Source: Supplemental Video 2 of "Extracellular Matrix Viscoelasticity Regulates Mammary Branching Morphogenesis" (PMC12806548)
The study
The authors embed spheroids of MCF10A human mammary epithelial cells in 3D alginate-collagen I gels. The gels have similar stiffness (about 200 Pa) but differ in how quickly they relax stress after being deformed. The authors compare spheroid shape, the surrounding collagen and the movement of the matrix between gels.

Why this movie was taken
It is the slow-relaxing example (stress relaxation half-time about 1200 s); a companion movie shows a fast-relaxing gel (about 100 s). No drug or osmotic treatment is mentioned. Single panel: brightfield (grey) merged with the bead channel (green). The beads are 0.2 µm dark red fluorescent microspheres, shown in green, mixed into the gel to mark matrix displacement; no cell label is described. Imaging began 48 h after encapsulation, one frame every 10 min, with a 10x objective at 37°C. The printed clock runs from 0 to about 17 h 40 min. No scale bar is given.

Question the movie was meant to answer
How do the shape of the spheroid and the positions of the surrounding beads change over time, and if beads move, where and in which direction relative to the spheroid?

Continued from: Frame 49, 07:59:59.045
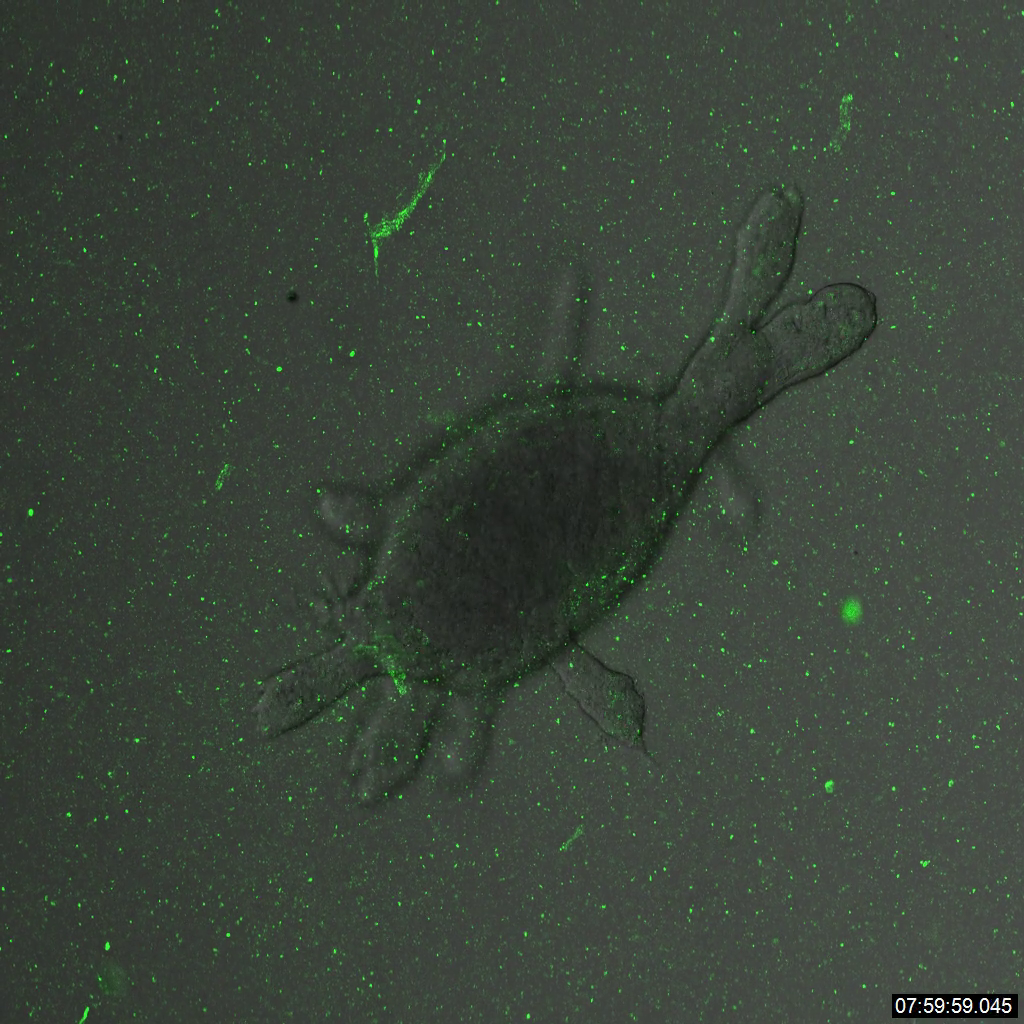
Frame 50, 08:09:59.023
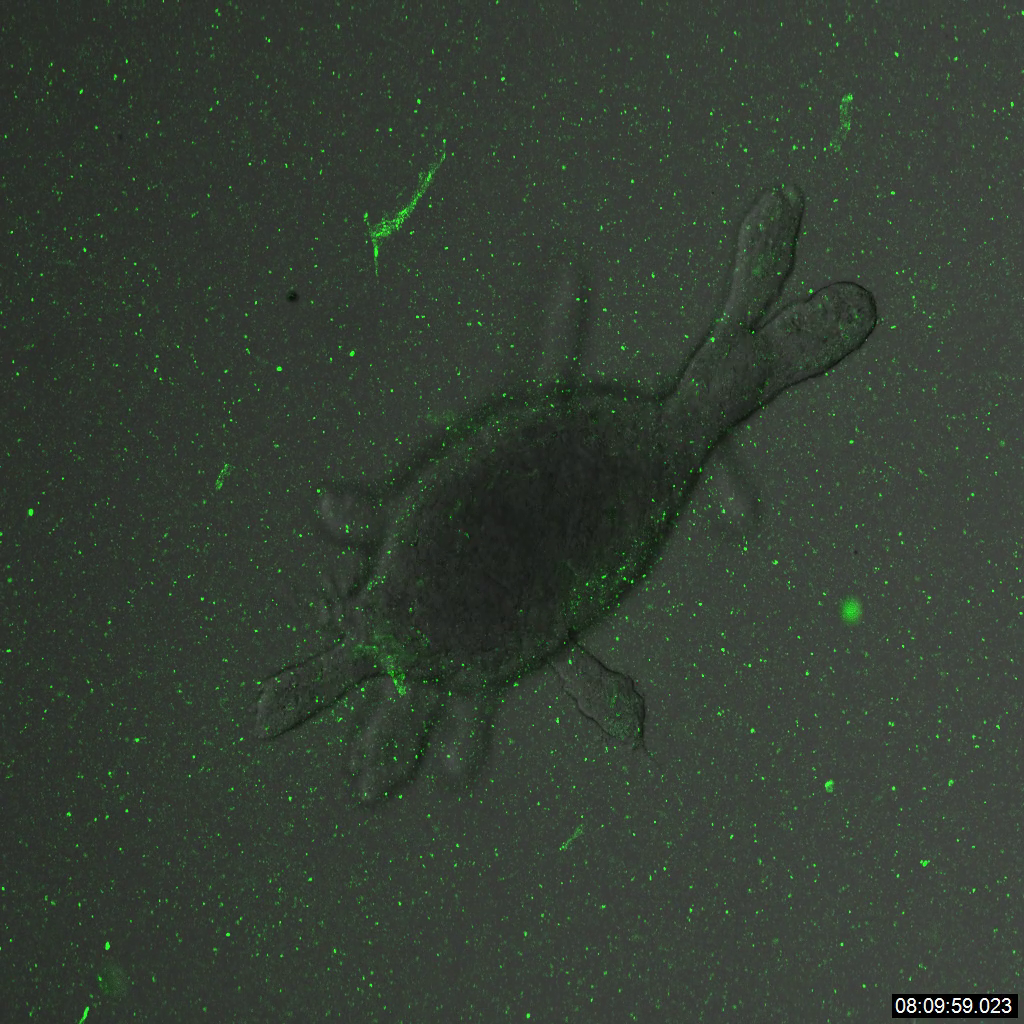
The spheroid is almost stationary over these 10 minutes. The flank bud keeps its spike, which looks fainter but still reaches about as far into the gel; the whole field dims by about a tenth at this frame, so the fading is not evidence that a leading cell is letting go of its collagen contact. The bud's end looks a little blunter, which the same step in illumination could explain. Both fork prongs and the opposite arms essentially keep their outlines, so the slow advance of the last stretch adds nothing measurable here.

Beads in the gel around the spike and ahead of the fork neither recoil outward nor move farther inward. The recently resumed pull is too slow to register in one frame, and its earlier displacement is being held. The dense patch near the arms and the beads along the body's flank also keep their arrangement, so the outward shift of the patch noted earlier has not visibly continued.

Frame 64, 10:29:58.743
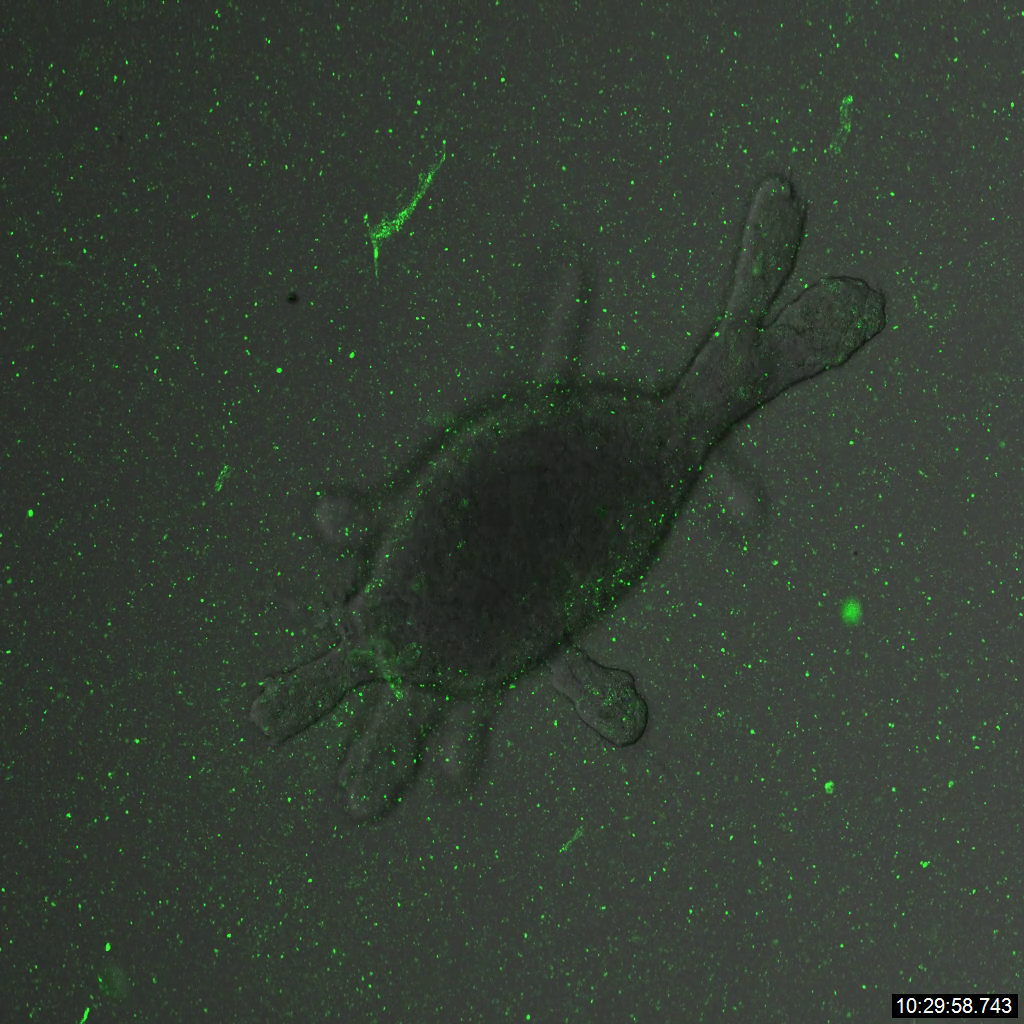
The flank bud has given up its spike and become a broad, rounded lobe. The spike shortens and fades by about 9:20, then the end widens while the neck stays narrow. Cells probably retracted their actin-rich protrusion and rounded up, with swelling or arrival of followers adding bulk. Beads on the bud become more conspicuous near its end, perhaps bound to or taken up by cells, though focus may contribute.

Elsewhere the branches still creep forward: both fork prongs gain slightly, the narrower one losing its notch and the broader one becoming angular, and the opposite arms reach a little farther. Losing a spike at one tip therefore does not halt outgrowth at the others.

The inward creep of beads ahead of the bud and the narrower prong stalls while these tips are rounded, which supports a link between pointed protrusions and pulling. The beads do not return outward over seven relaxation half-times, so the earlier displacement was probably plastic, or other cells still hold the gel. Beads beside the body's flank, by contrast, keep sliding toward the arms. The dense patch near the arms dims and loosens, through bead redistribution or focus.

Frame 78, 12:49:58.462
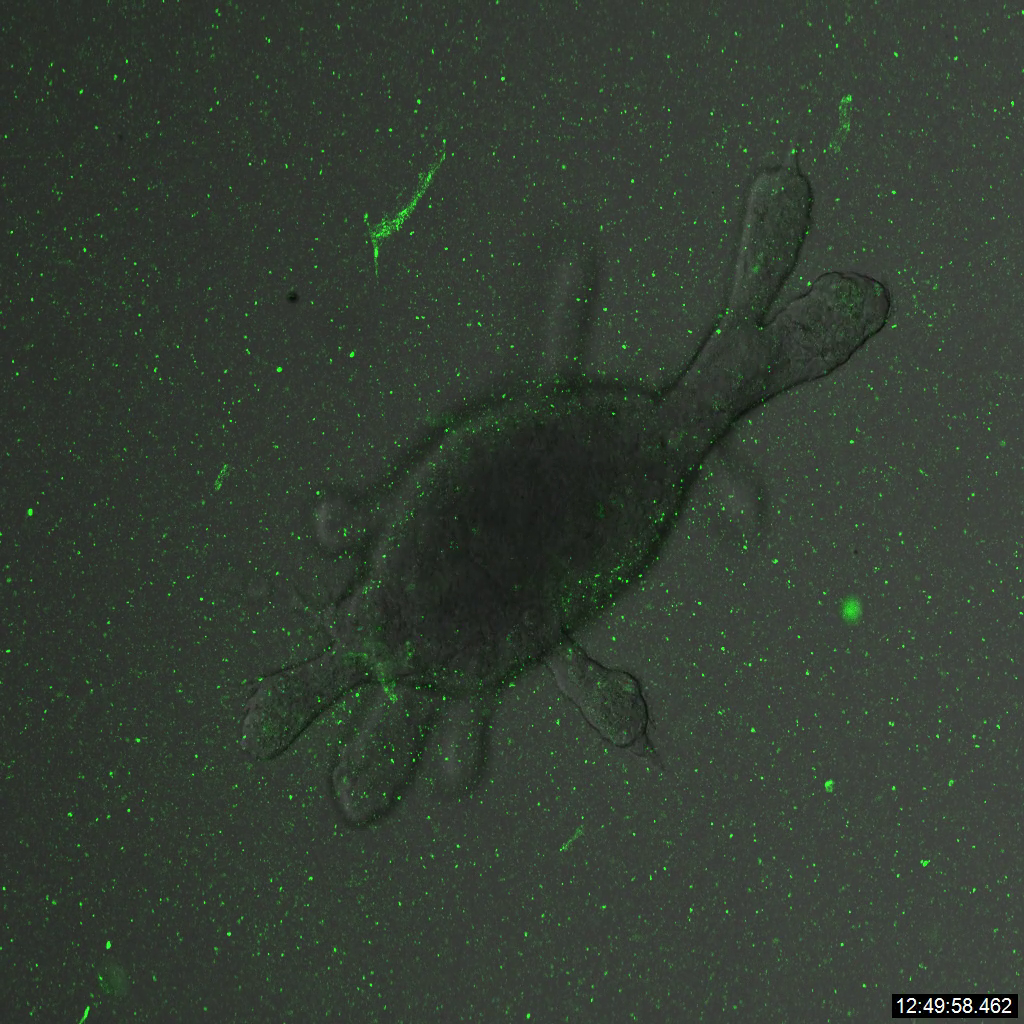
The flank bud has begun another cycle of probing, so withdrawal of its earlier spike was temporary. A thin spike reappears within the first hour while the rounded end turns angular and tapers, and it persists as the end later fills out again. A leading cell has probably renewed its actin-rich protrusion and collagen adhesions, with followers moving in behind. The fork's narrower prong does something similar: it lengthens, its tip broadens and a fine spike now projects from it, while the broader prong gains only slightly. Among the opposite arms, the outer one loses its pointed corner and swells into a rounded lobe, and its neighbour becomes a fuller club.

The body darkens toward the arms, perhaps because cells shift or pile up there, though focus could contribute. The bright bead cluster on the bud disperses, consistent with cells carrying beads.

With the spikes back, the gel ahead of the narrower prong and the outer arm is drawn toward them again, by about 2% of a prong's width over seven relaxation half-times. Beads ahead of the bud hardly move yet, so a spike alone does not guarantee a detectable pull. Gel beside the body's flank continues to slide toward the arms.

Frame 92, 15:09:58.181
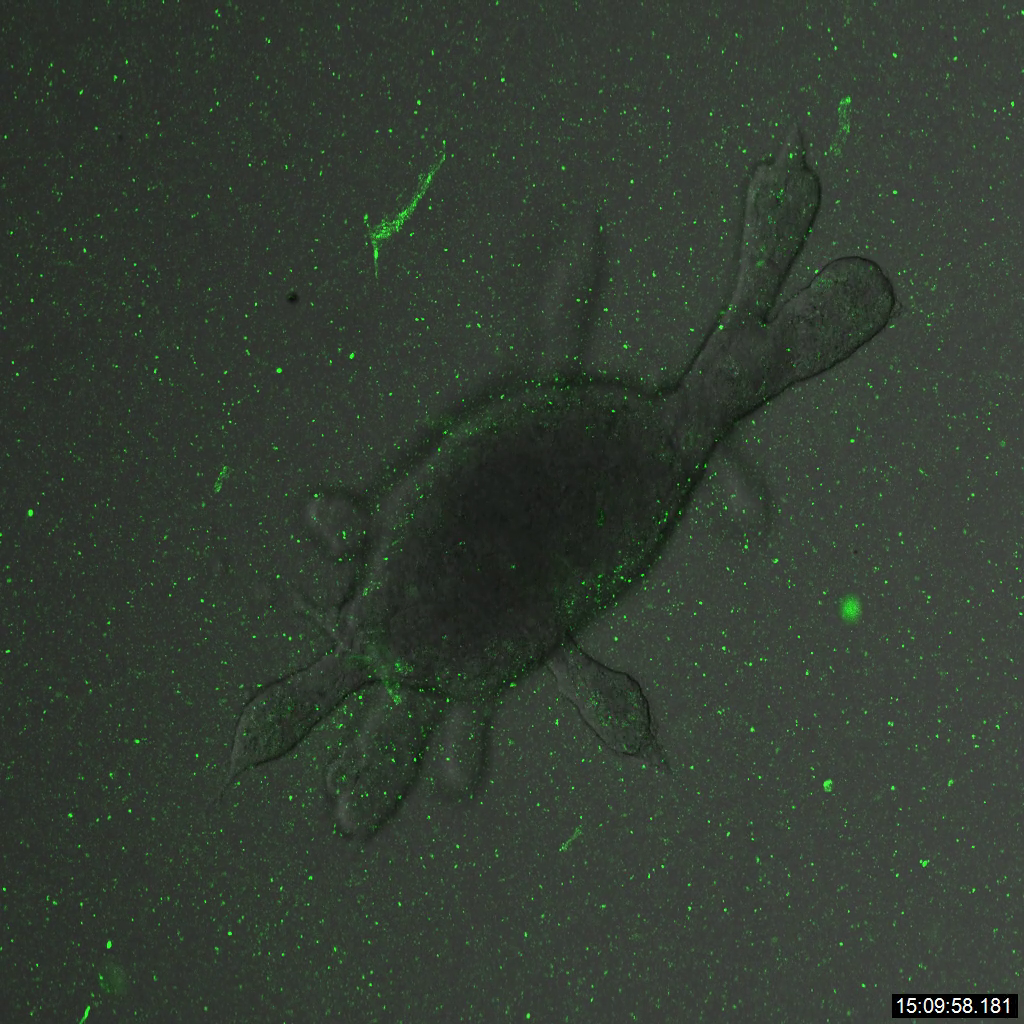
Several tips now carry spikes, and their pull on the matrix is the strongest so far. Among the opposite arms, the outer one tapers at one corner of its rounded lobe into a point with a fine spike, and its axis swings slightly that way. Leading cells have probably established a new collagen contact there, with the rest of the arm following. The fork's narrower prong broadens at its end and extends a longer spike, whereas the broader prong smooths into a rounded club that reaches slightly farther. The flank bud narrows again toward its spike. Out-of-focus projections on the opposite flank also change, one lengthening and another filling out, so outgrowth probably occurs in several planes, although focus may contribute.

Gel beads converge on the spiked tips: ahead of the bud they move inward by roughly 5% of a prong's width, ahead of the narrower prong by about 3%, and ahead of the outer arm by about 2%, while distant beads barely shift. The bead streak near the narrower prong is drawn slightly the same way. No such pull is clear ahead of the rounded, broader prong. In mammary organoids in collagen, contractile branches deform the matrix most directly in front of their tips (PMC8115695), and actomyosin traction is the likely cause here too.

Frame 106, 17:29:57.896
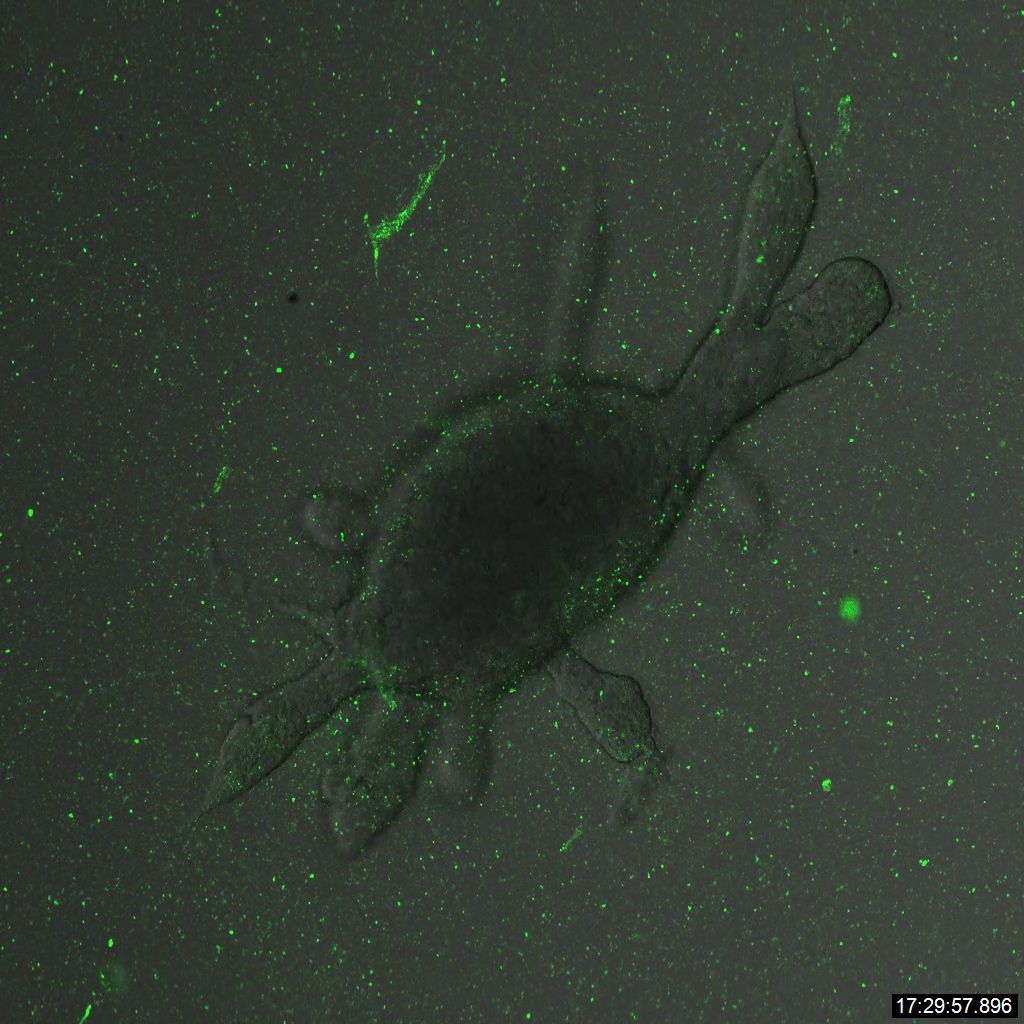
The branches are still growing unevenly, and the clearest new step is at the flank bud, where the tip sends out a second, turning outgrowth. From about 16:20 a blunt, pale lobe emerges beside the old spike, bends back toward the arms and reaches most of its length by 17:10, while the bud behind it hardly moves. Its blurred end, and a second blurred bulge that appears briefly on the bud's other side from about 16:50, suggest that the tip is growing partly out of plane. A leading cell has probably taken a new direction, perhaps squeezing through a narrow gap in the gel. Beads lie at its base, possibly carried by the cell.

The fork's narrower prong loses its broad, notched end and draws into a single long point, consistent with its tip protrusions merging behind one dominant leader. The broader, rounded prong stalls. Two arms taper and lengthen, and an out-of-focus projection on the opposite flank extends.

The outer arm now pulls most: beads ahead of it move inward by about 4% of a prong's width, and gel along the body's flank slides toward the arms from the other side. Ahead of the bud and the narrower prong the inward movement slows, and late on it reverses slightly at the prong as the tip passes the bead streak. Traction therefore shifts from branch to branch while outgrowth continues.

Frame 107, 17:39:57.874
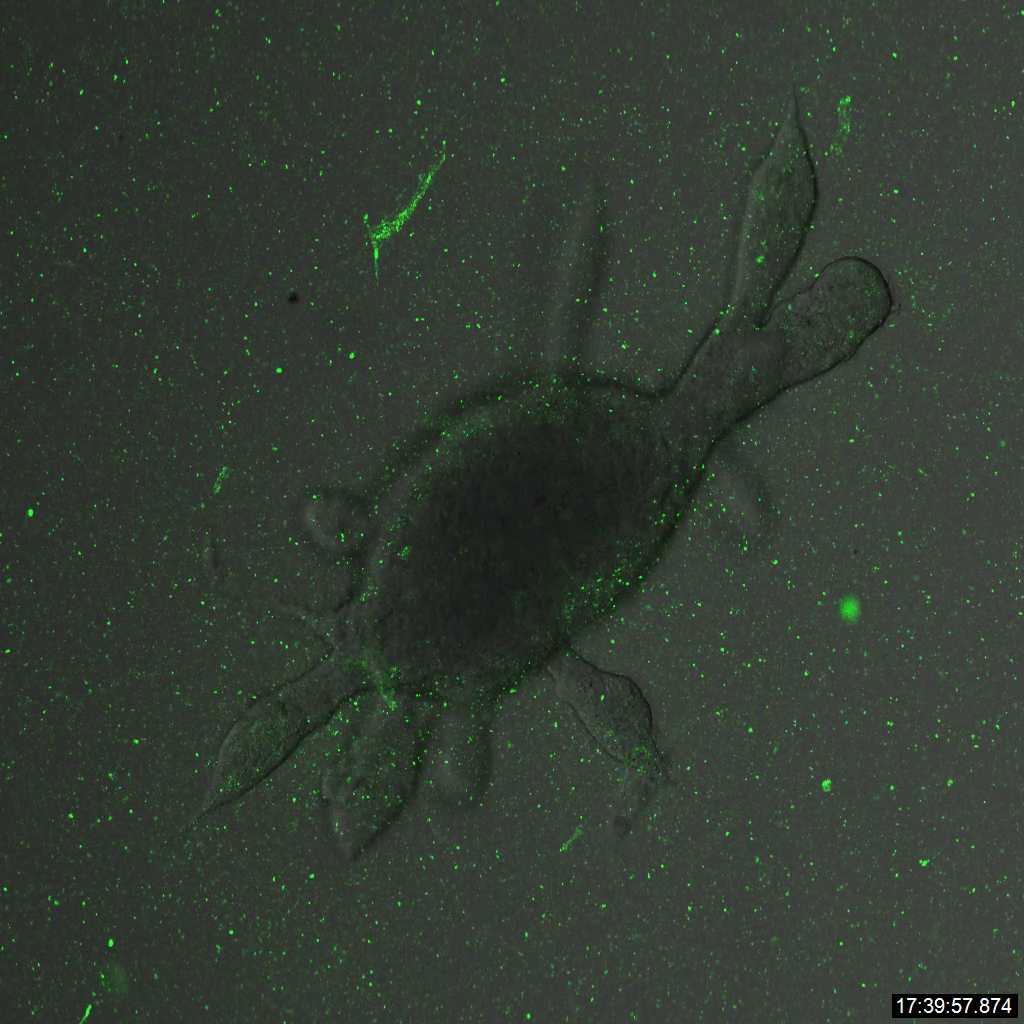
The spheroid barely changes over these last 10 minutes, and the flank bud's new outgrowth is the only branch clearly still advancing. Its blurred end moves on by about as much as in earlier 10-minute steps, while the bud's rounded end becomes less distinct and blends into the outgrowth's base, where beads still cluster. Cells may be feeding into the new direction behind their leader. The outer arms' tips look crisper without clear advance, and a small bead cluster appears over the body near the opposite flank; a slight focus change could explain both, though moving cells could also carry beads into view. Both fork prongs hold their outlines.

Gel beads around the bud, arms and fork keep their positions in this one step. Over the whole movie, however, they have converged on the spiked tips: the nearest beads ahead of the outer arm, bud and narrower prong have moved inward by roughly 15 to 25% of a prong's width, fading with distance, whereas gel beside the body's flank and the fork's base has slid outward along the branches. The spheroid has therefore changed shape by intermittent, branch-by-branch outgrowth coupled to slow local traction at pointed tips, probably from actomyosin, while the branch sides push or drag the gel outward.

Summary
MCF10A cells form a cohesive spheroid that extends multicellular branches into alginate-collagen while its pointed tips slowly pull the gel toward them. In other work, leading cells grip collagen through integrins and pull with actomyosin while followers fill in behind; cell borders and forces are not resolved here, so that mechanism is inferred. The spheroid was already branched at 0 h. By 3 h both fork prongs and the flank bud had lengthened. The bud grew a spike from about 3:30, and the narrower prong was pointed by 4:40. Around 6:30 most tips paused, and by 8 h outgrowth had resumed. The bud lost its spike by about 9:20 and had regained one by 12:50. The outer arm swelled by 12:50, then tapered to a spiked point by 15:10. From about 16:20 the bud sent out a turning outgrowth, and by 17:30 the narrower prong had drawn into a long point. The broader prong remained rounded. Inward bead movement stalled while the bud and narrower prong were rounded and was strongest between 12:50 and 17:30. The gel could relax stress many times over this period, so slow, sustained forces could remodel it.

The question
Largely answered in this plane. Comparing 0, 8, 12:50 and 17:40, the spheroid becomes more branched by lengthening separate arms; the body widens by only about a tenth. Beads do move, and the direction depends on place. Ahead of the outer arm, the bud and the narrower prong they move inward, toward the tips; the nearest shift by roughly 15 to 25% of a prong's width over about 17 h, and the shift fades with distance. Beside the body's flank and the fork's base they slide outward along the branches, and the bead patch at the arms' base shifts toward the arms, although focus changes and carriage by cells complicate that patch. Ahead of the rounded prong there is no clear pull. Mammary organoids in collagen show a similar pull in front of their branch tips (PMC8115695). Out-of-plane displacements remain unresolved.

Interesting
1. Tips switch between rounded lobes and spikes, and the inward creep at the bud and the narrower prong stalled when they were rounded (8:10 to 10:30). Spikes may be the main sites of traction. Switching is clear; the link is a moderate-confidence guess, since the bud pulled little just after its spike returned. Test with labelled actin and collagen imaging, and integrin, Arp2/3 or ROCK inhibition.

2. The fork's cleft moves little while the narrower prong nearly doubles its length beyond it, so extension is concentrated there. Followers may migrate in, or tip cells may divide or swell. Localization is fairly certain; mechanism is not. Test with nuclear tracking, a cell-volume marker and division blockade.

3. Beads drawn toward the bud and narrower prong did not return when those tips rounded up. The gel may have deformed plastically, so that each pull is kept, or other cells may still hold it. Confidence is moderate. Test by relaxing the cells late with a contractility inhibitor or lysis, tracking beads in 3D for recoil, and comparing gels with different relaxation times.

